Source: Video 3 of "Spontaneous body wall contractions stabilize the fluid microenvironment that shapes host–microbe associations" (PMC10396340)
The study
The authors film the freshwater polyp Hydra, which stays attached by its foot and from time to time contracts its whole body. They combine body tracking, flow measurement, modelling and bacterial profiling to ask what these contractions do to the surrounding water and to the bacteria living on the body surface.

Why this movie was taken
It measures water motion around Hydra vulgaris strain AEP polyps at rest (between contractions) and during spontaneous contractions. The water contains 1 µm green-fluorescent microspheres, lit by a violet laser sheet about 1 mm thick across or along the body column and filmed from the top or side through a stereo microscope at 60 frames per second. Particle displacement gives the velocity field (arrows and colour show flow speed in the paper's figures). The movie is edited, with text cards and a closing plot of boundary layer thickness (δ, mm) against 1/Umax (s/mm); blue filled dots are rest, red open circles contraction. Playback speed, the order of views and any scale bar are not known.

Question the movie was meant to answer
How does the water around the polyp move at rest and during a contraction, and how thick is the fluid boundary layer in each state?

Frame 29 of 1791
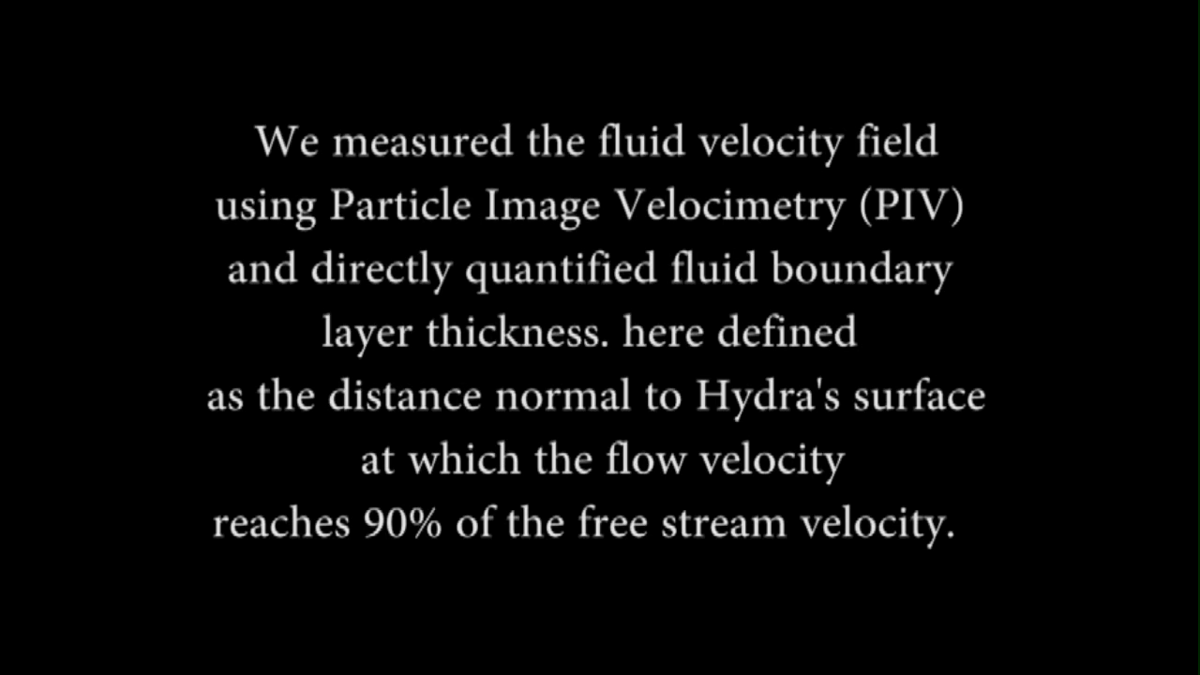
The system is a Hydra polyp and the film of water that clings to it. The body column is a tube of two epithelial layers on either side of an extracellular matrix, the mesoglea, with tentacles and mouth at one end and an adhesive foot at the other. In other work, the contractile fibres of the outer epithelial cells run lengthwise (PMC10942621), and a nerve net triggers them together in bursts (PMC7452734), so the column shortens into a ball within seconds and then re-extends slowly. The outer cells carry a glycocalyx, a sugar-rich coat in which the resident bacteria live (PMC5698334).

Water touching this surface moves with it, and viscosity couples that water to the layers beyond. In the part of this boundary layer closest to the animal, oxygen, wastes and bacterial products probably move mainly by diffusion. The experiment asks whether the muscle-driven contraction moves water fast enough to change that layer. The opening card defines its thickness as the distance normal to Hydra's surface at which flow reaches 90% of the free stream velocity, so it will be read from tracked microspheres.

No polyp or water is in view yet, so this frame cannot tell us whether the animal is resting or contracting.

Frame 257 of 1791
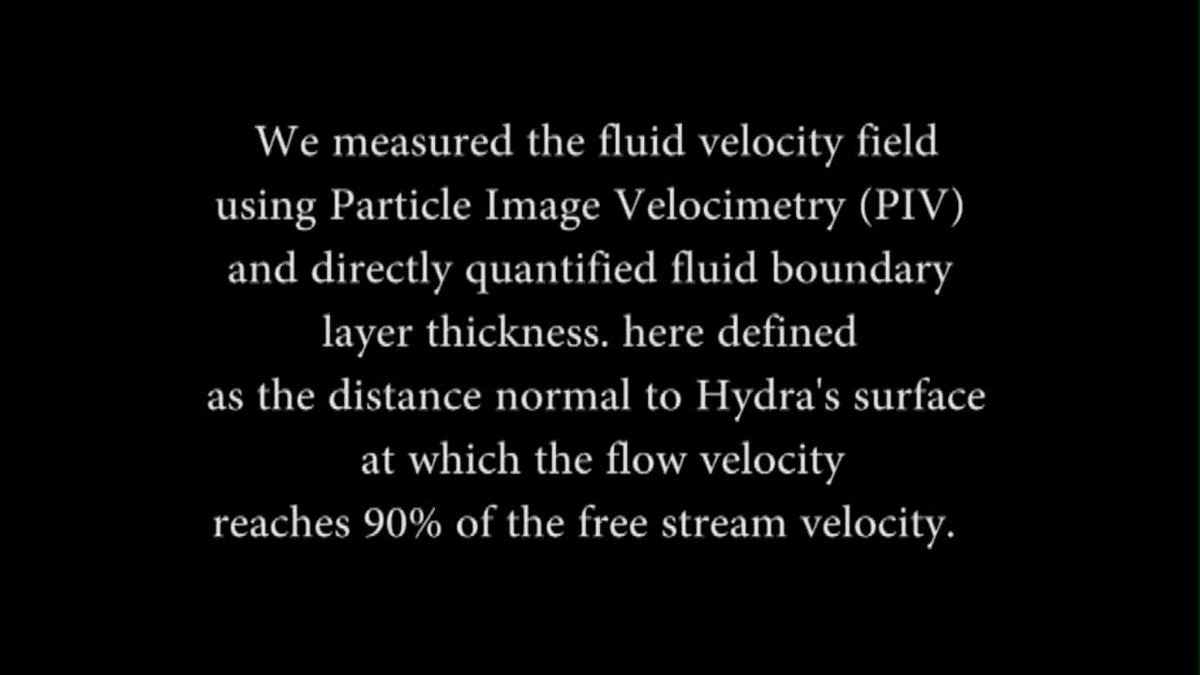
The polyp and its surrounding water are still out of view, and the same definition card stays up throughout, so this interval says nothing about whether the animal is resting or contracting, or how long either state lasts.

The definition does affect how later frames should be read. Because the layer's edge is set at 90% of the free stream velocity, its thickness describes the shape of the velocity profile beside the outer epithelium, not how fast the water moves. A polyp in nearly still water and one pulling water along during a contraction could therefore have layers of similar thickness but very different speeds, so both values are needed to judge what the bacteria on the glycocalyx experience.

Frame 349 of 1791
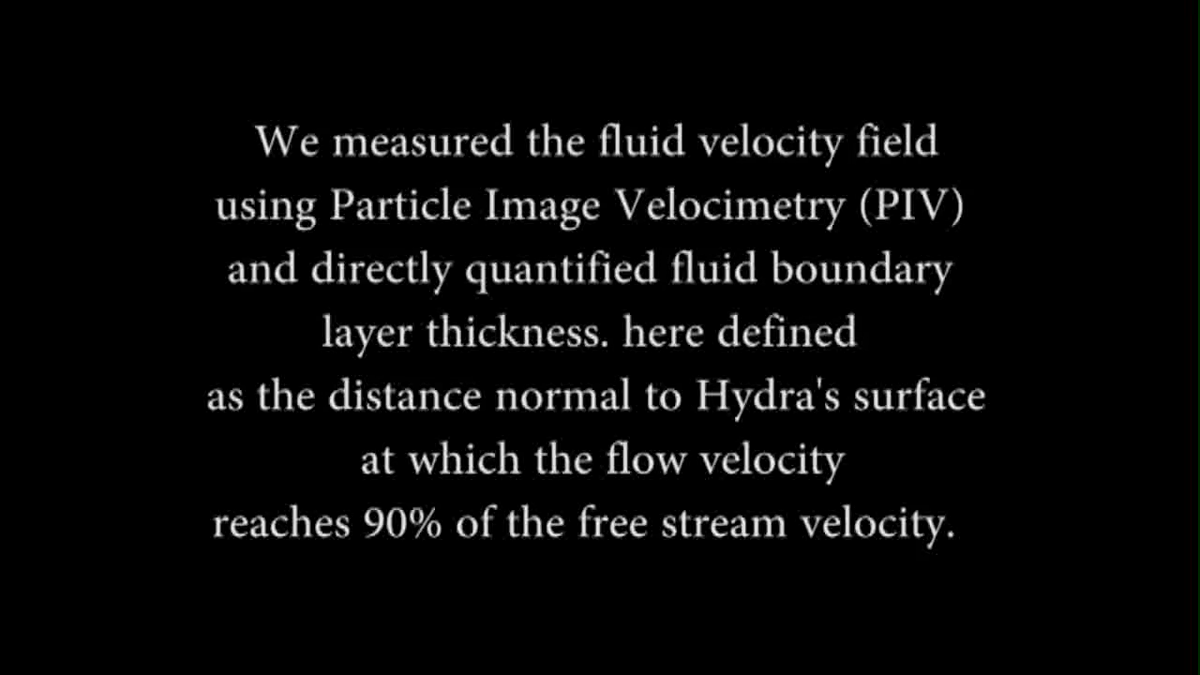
The polyp is still out of view and the definition card has not changed, so these frames add nothing about Hydra's resting state, its contractions or their timing.

The same viscous coupling can act in two ways: beside a motionless body wall it holds back passing water, while beside a shortening body wall it drags nearby water along. The card's definition, with speed rising away from the surface to 90% of the free stream, fits the first case most directly. During a contraction the outer epithelium itself moves, so the later velocity fields should be read as water motion relative to that moving surface where possible.

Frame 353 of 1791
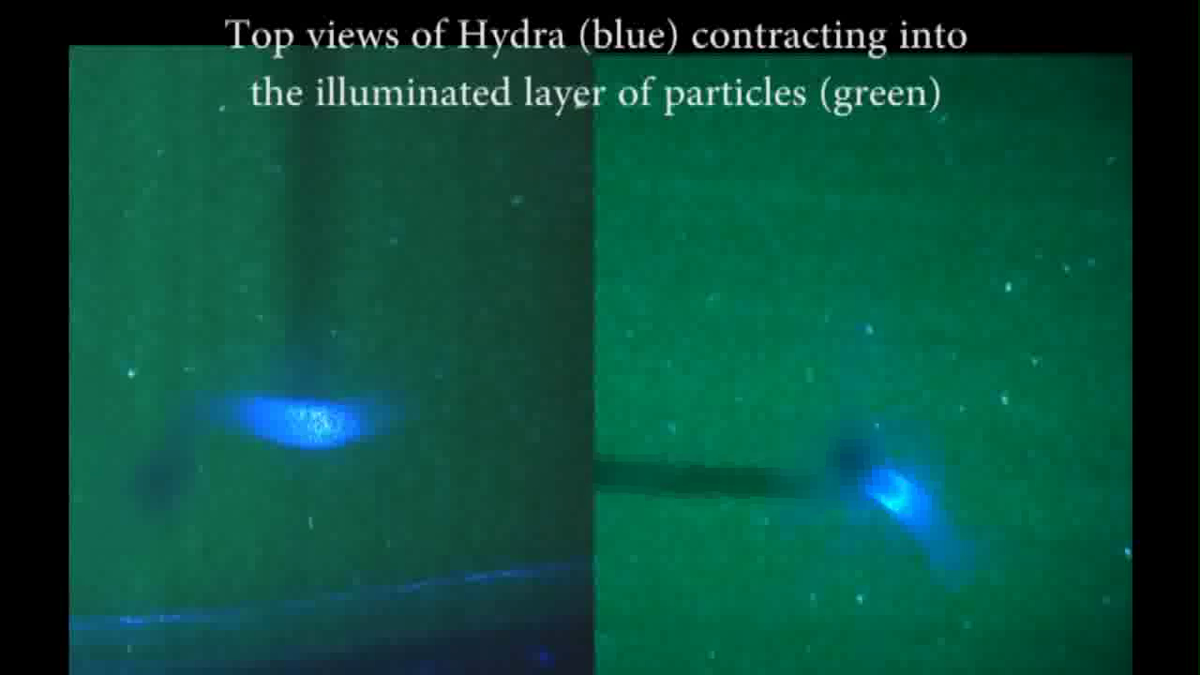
Two Hydra polyps are now in view, seen from above in particle-seeded water, each with part of its body column crossing the laser sheet. The lit tissue is the sheet-facing part of the column, and the fainter, blurred parts next to it probably lie above or below the sheet. The elongated outlines suggest the sheet cuts the bodies obliquely, so they should not be read as body length or degree of contraction.

The caption says these animals contract into the lit layer. If the heads are above the sheet, longitudinal shortening by the outer epithelial cells would pull them and their tentacles down into this water, pushing some aside and dragging some along. I cannot yet see that: the left polyp keeps its outline over the first moments after the cut, too short a time to tell rest from early contraction.

The dark band behind each animal is its shadow in the laser light, so weak particle signal there does not mean still water.

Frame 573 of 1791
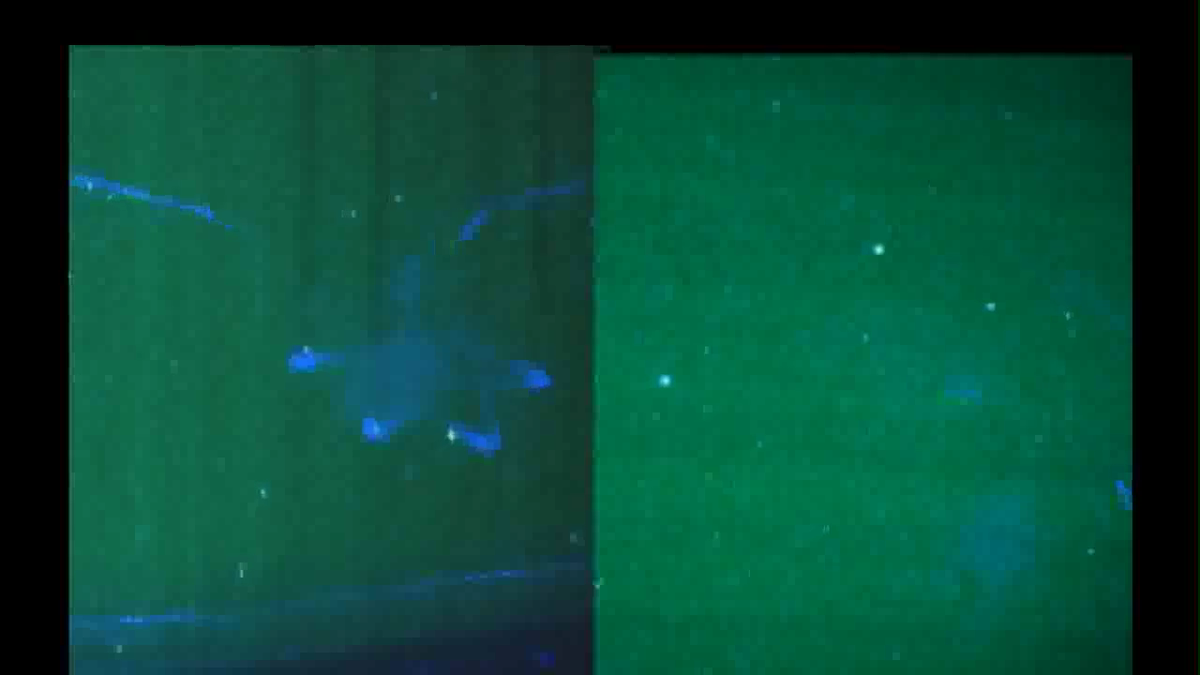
Both polyps contract, pulling their heads down through the lit layer toward the foot and carrying their bodies out of it. Before this the left polyp swings: its lit section becomes rounder and shifts sideways within a short time, probably as the column turns more upright, and then holds still until its crown arrives. The tentacle crown enters the sheet in the right polyp first and in the left one somewhat later. The dark patch beside each column, probably body above the sheet blocking the view, disappears as the head descends. The outer epithelium's lengthwise fibres probably drive this, fired by the nerve net.

The right polyp contracts in two pulls. Its crown spreads across the sheet, almost stops, and then drops abruptly, so most of the tentacle cluster leaves the layer and two long tentacles are drawn quickly along their own curve. Hydra's contraction bursts are known to consist of several pulses (PMC7452734). The left polyp shows one main descent with no such halt.

Several tentacles stay long and curved, so they seem to trail the head, probably held back by water drag. The scattered microspheres do not reveal a full flow pattern, but those near the right polyp drift sideways after its second pull. The left polyp then changes little, consistent with a contracted phase.

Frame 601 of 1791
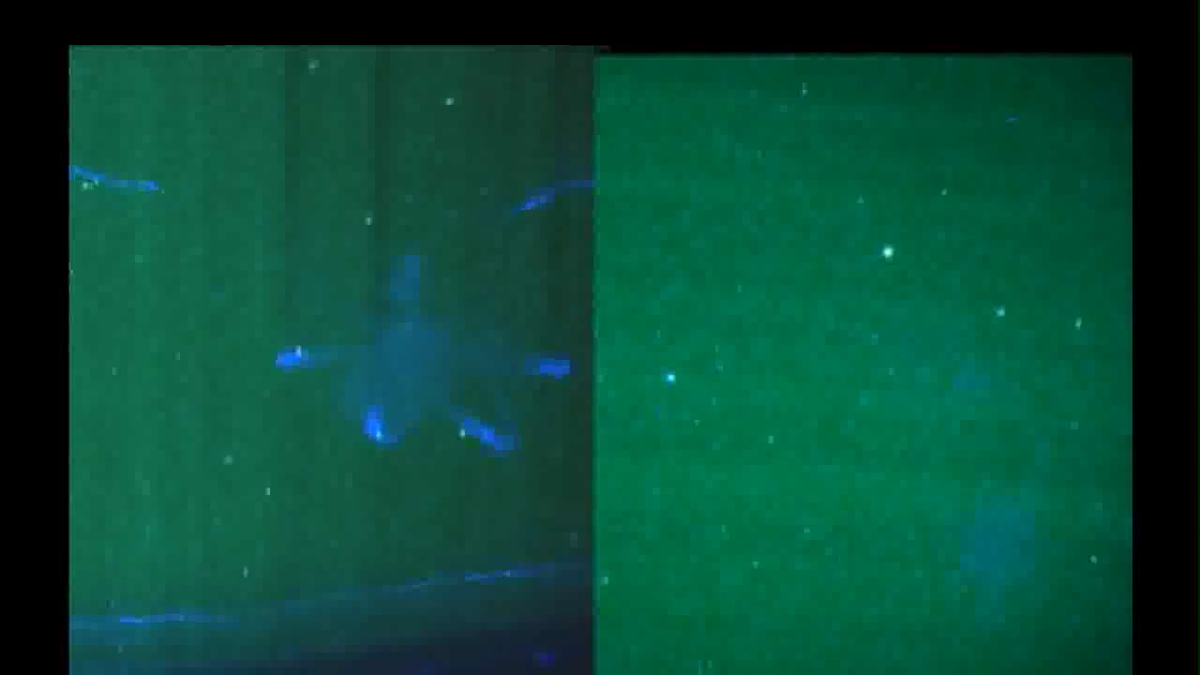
Both polyps stay contracted beneath the sheet while their tentacles keep settling after them. In the left polyp, the dim body blur holds its place, but most tentacle crossings creep outward from it, and the two long side tentacles lose their inner lit ends. If these tentacles slope up from the sunken head, outward movement means they are splaying, or the head is still sinking slightly; re-extension would tend to bring the crossings inward. The right polyp's body blur also persists as a lit tentacle piece beside it leaves the layer. The slow, steady pace suggests sinking or relaxing tentacles rather than a new burst of muscle firing.

The water is not still. Microspheres around both animals mostly drift slowly to one side, without converging on the body, and on the left those above the polyp move farther than those below it. This looks more like residual or background circulation than suction by the head, though out-of-sheet flow would be missed.

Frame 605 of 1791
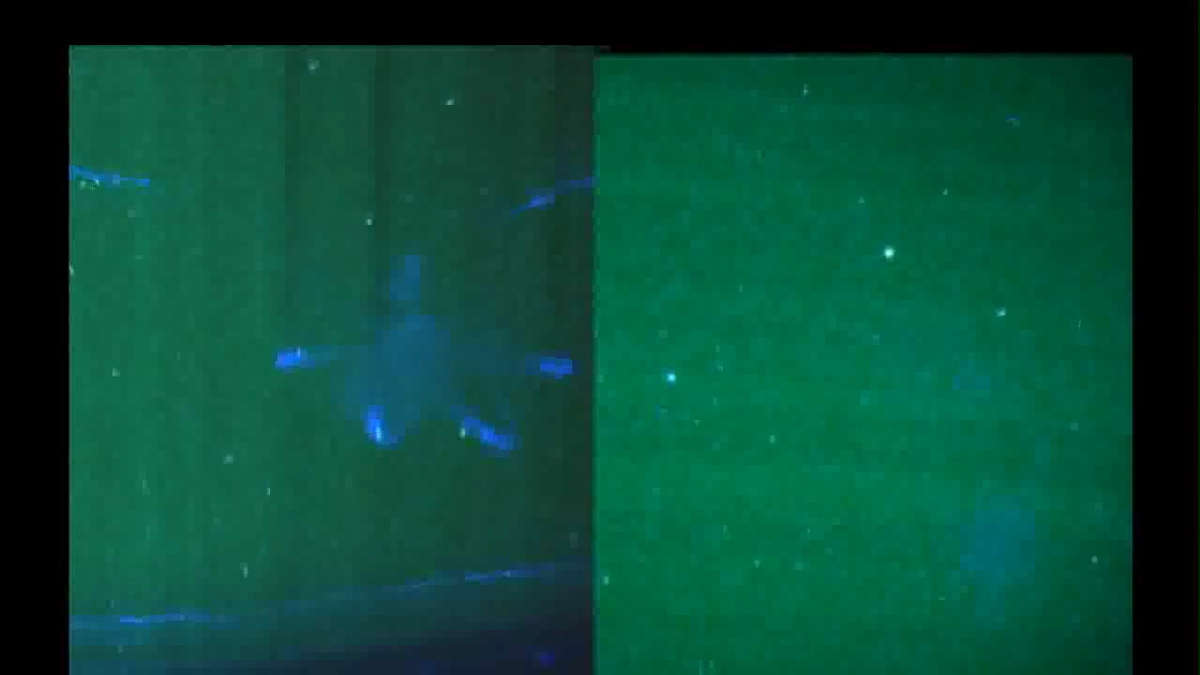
Both polyps hold their contracted state, and only the last settling of the tentacles continues. In the left polyp the dim body blur stays put beneath the sheet, and the crossings of the tentacles nearest it barely move. Of the two long side tentacles, the left one loses a little more of its inner lit end and the right one shifts slightly. The interval is very short, so this only shows that no new burst of outer-epithelial shortening, and no visible re-extension, has begun.

Free microspheres creep sideways by about a particle width or less, in the same direction around both animals, which still fits slow background or leftover circulation. The few bright particles touching the left polyp's tentacles seem to stay with them instead. That could mean they are stuck to the tentacle surface or held in the slow water beside it. The drift is too small here to separate these, or to give a boundary layer thickness.

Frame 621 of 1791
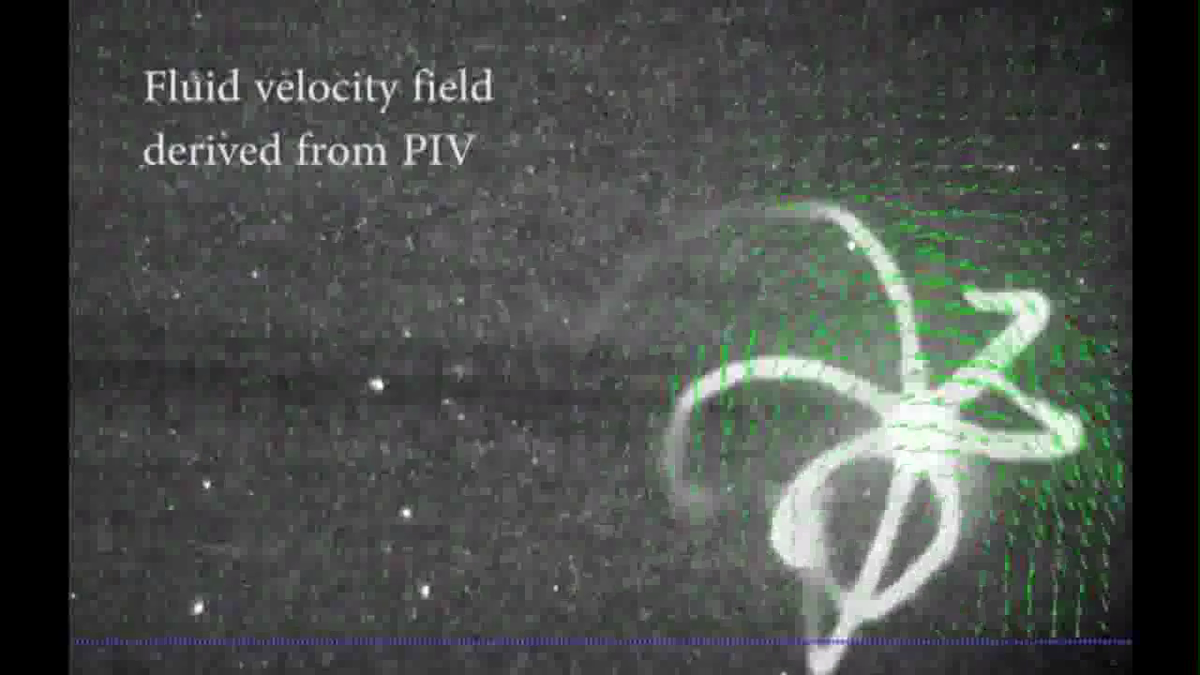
The right-hand polyp's contraction is now replayed with the velocity field drawn on it, recognisable by the same tentacle shapes, and its moving crown sets nearby water in motion. Outer-epithelial shortening, probably driven by a nerve-net burst, pulls the head into the sheet. Bright crossing tentacles replace the lit column section, while their hub shifts sideways toward and past where the column was cut, so the head does not travel straight down. The long, hooked tentacles trail it, as expected from water drag.

Velocity vectors are first long only beside the leading tentacles. They then surround more of the crown and finally become long, at a steep angle to the hub's path, on its far flank, while distant water shows much smaller vectors. This fits water being pushed and dragged by the tentacles, with some probably turning around the crown, and shows the local flow that the raw microspheres had not revealed. Vectors over tentacles track tissue rather than water, vertical flow is missed, and no boundary layer thickness can be read yet.

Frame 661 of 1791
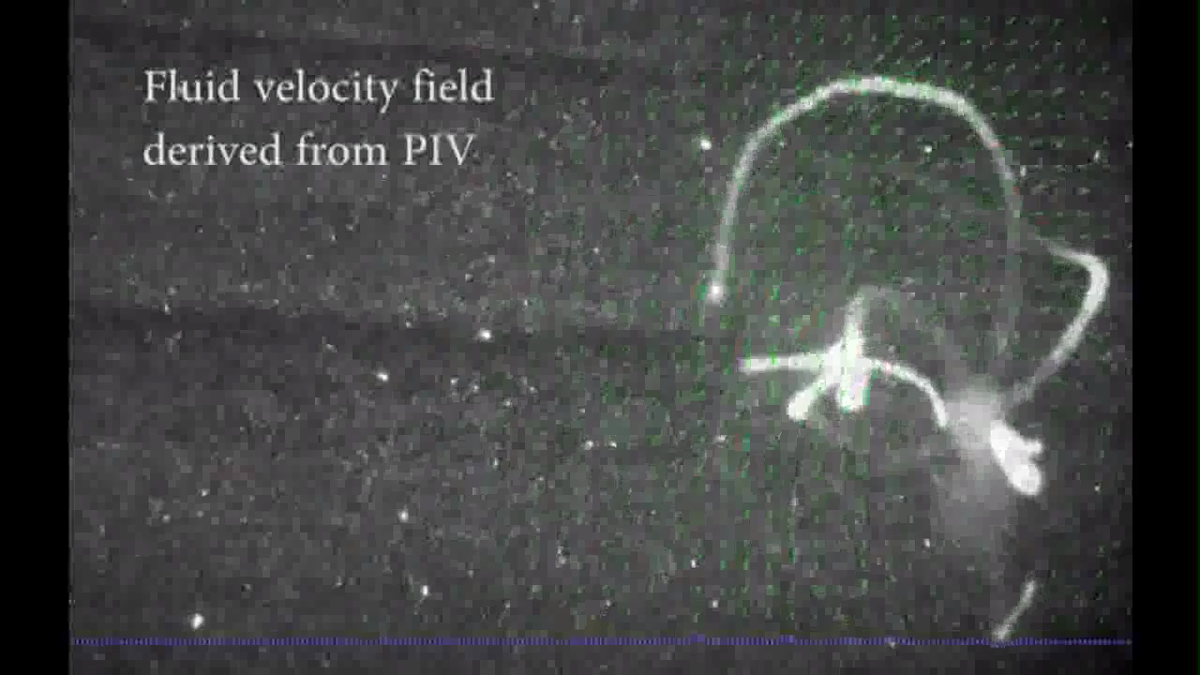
The polyp's first strong pull ends, and the water it stirred slows as the crown stops. The hub still edges sideways at first, then holds its place while dimming to a blur, so the remaining movement is mostly downward, as outer-epithelial shortening slows or pauses. The tentacles then cross the sheet only as separate pieces because their bases have sunk with the head.

Vectors are longest early, around the crown and along its far flank. They shorten clearly once the hub halts, but weak motion persists over a broad area. This fits viscosity damping a flow that is no longer being driven. Beside the trailing tentacles the vectors run along the same line in which a tentacle cluster and the long arched tentacle shift, so tissue and water probably move together there. Bright microspheres far from the animal move only slowly, so strong stirring stays local. How thick the layer beside the body wall is cannot be read from this view.

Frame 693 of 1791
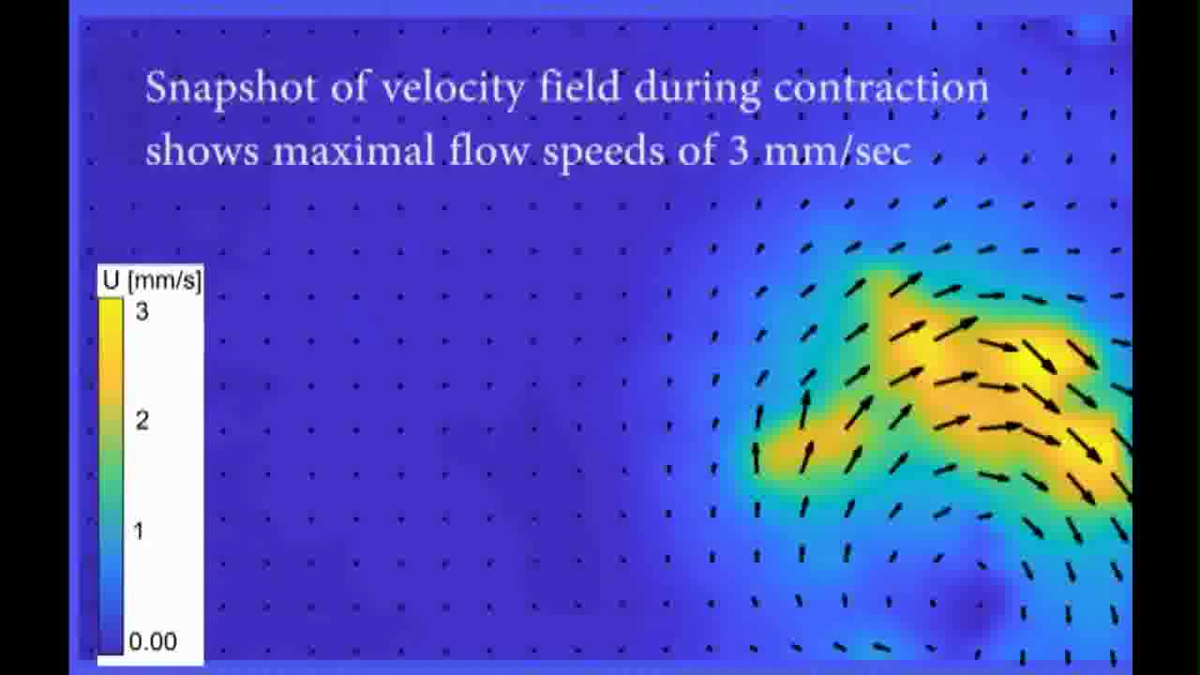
The polyp first holds nearly still, its contracted crown barely moving while the arched tentacle slowly follows and vectors stay short. It then abruptly pulls again: the tentacle cluster leaves the sheet except for one crossing, the body blur dims, and the outer tentacles are drawn quickly along their own curve. This is the second drop already seen in the raw view of this animal. Contraction bursts in Hydra are known to consist of several pulses (PMC7452734), so it is probably a second pulse of outer-epithelial shortening. Bright distant microspheres shift little across the jump, which argues against a long cut.

Water beside the tentacles turns with their curve. The velocity map then shown is of an unstated moment, but it does not fit this second pull, when the longest vectors follow the outer tentacles. Its fast band, at about 2–3 mm/s, lies where the hub and leading tentacles were when the crown first spread through the sheet, so it probably shows that moment. Flow turns around a quiet centre, and distant water is near zero. At that speed, inertia probably matters about as much as viscosity around the body. Much of the fast band may be tracked tentacle rather than water.

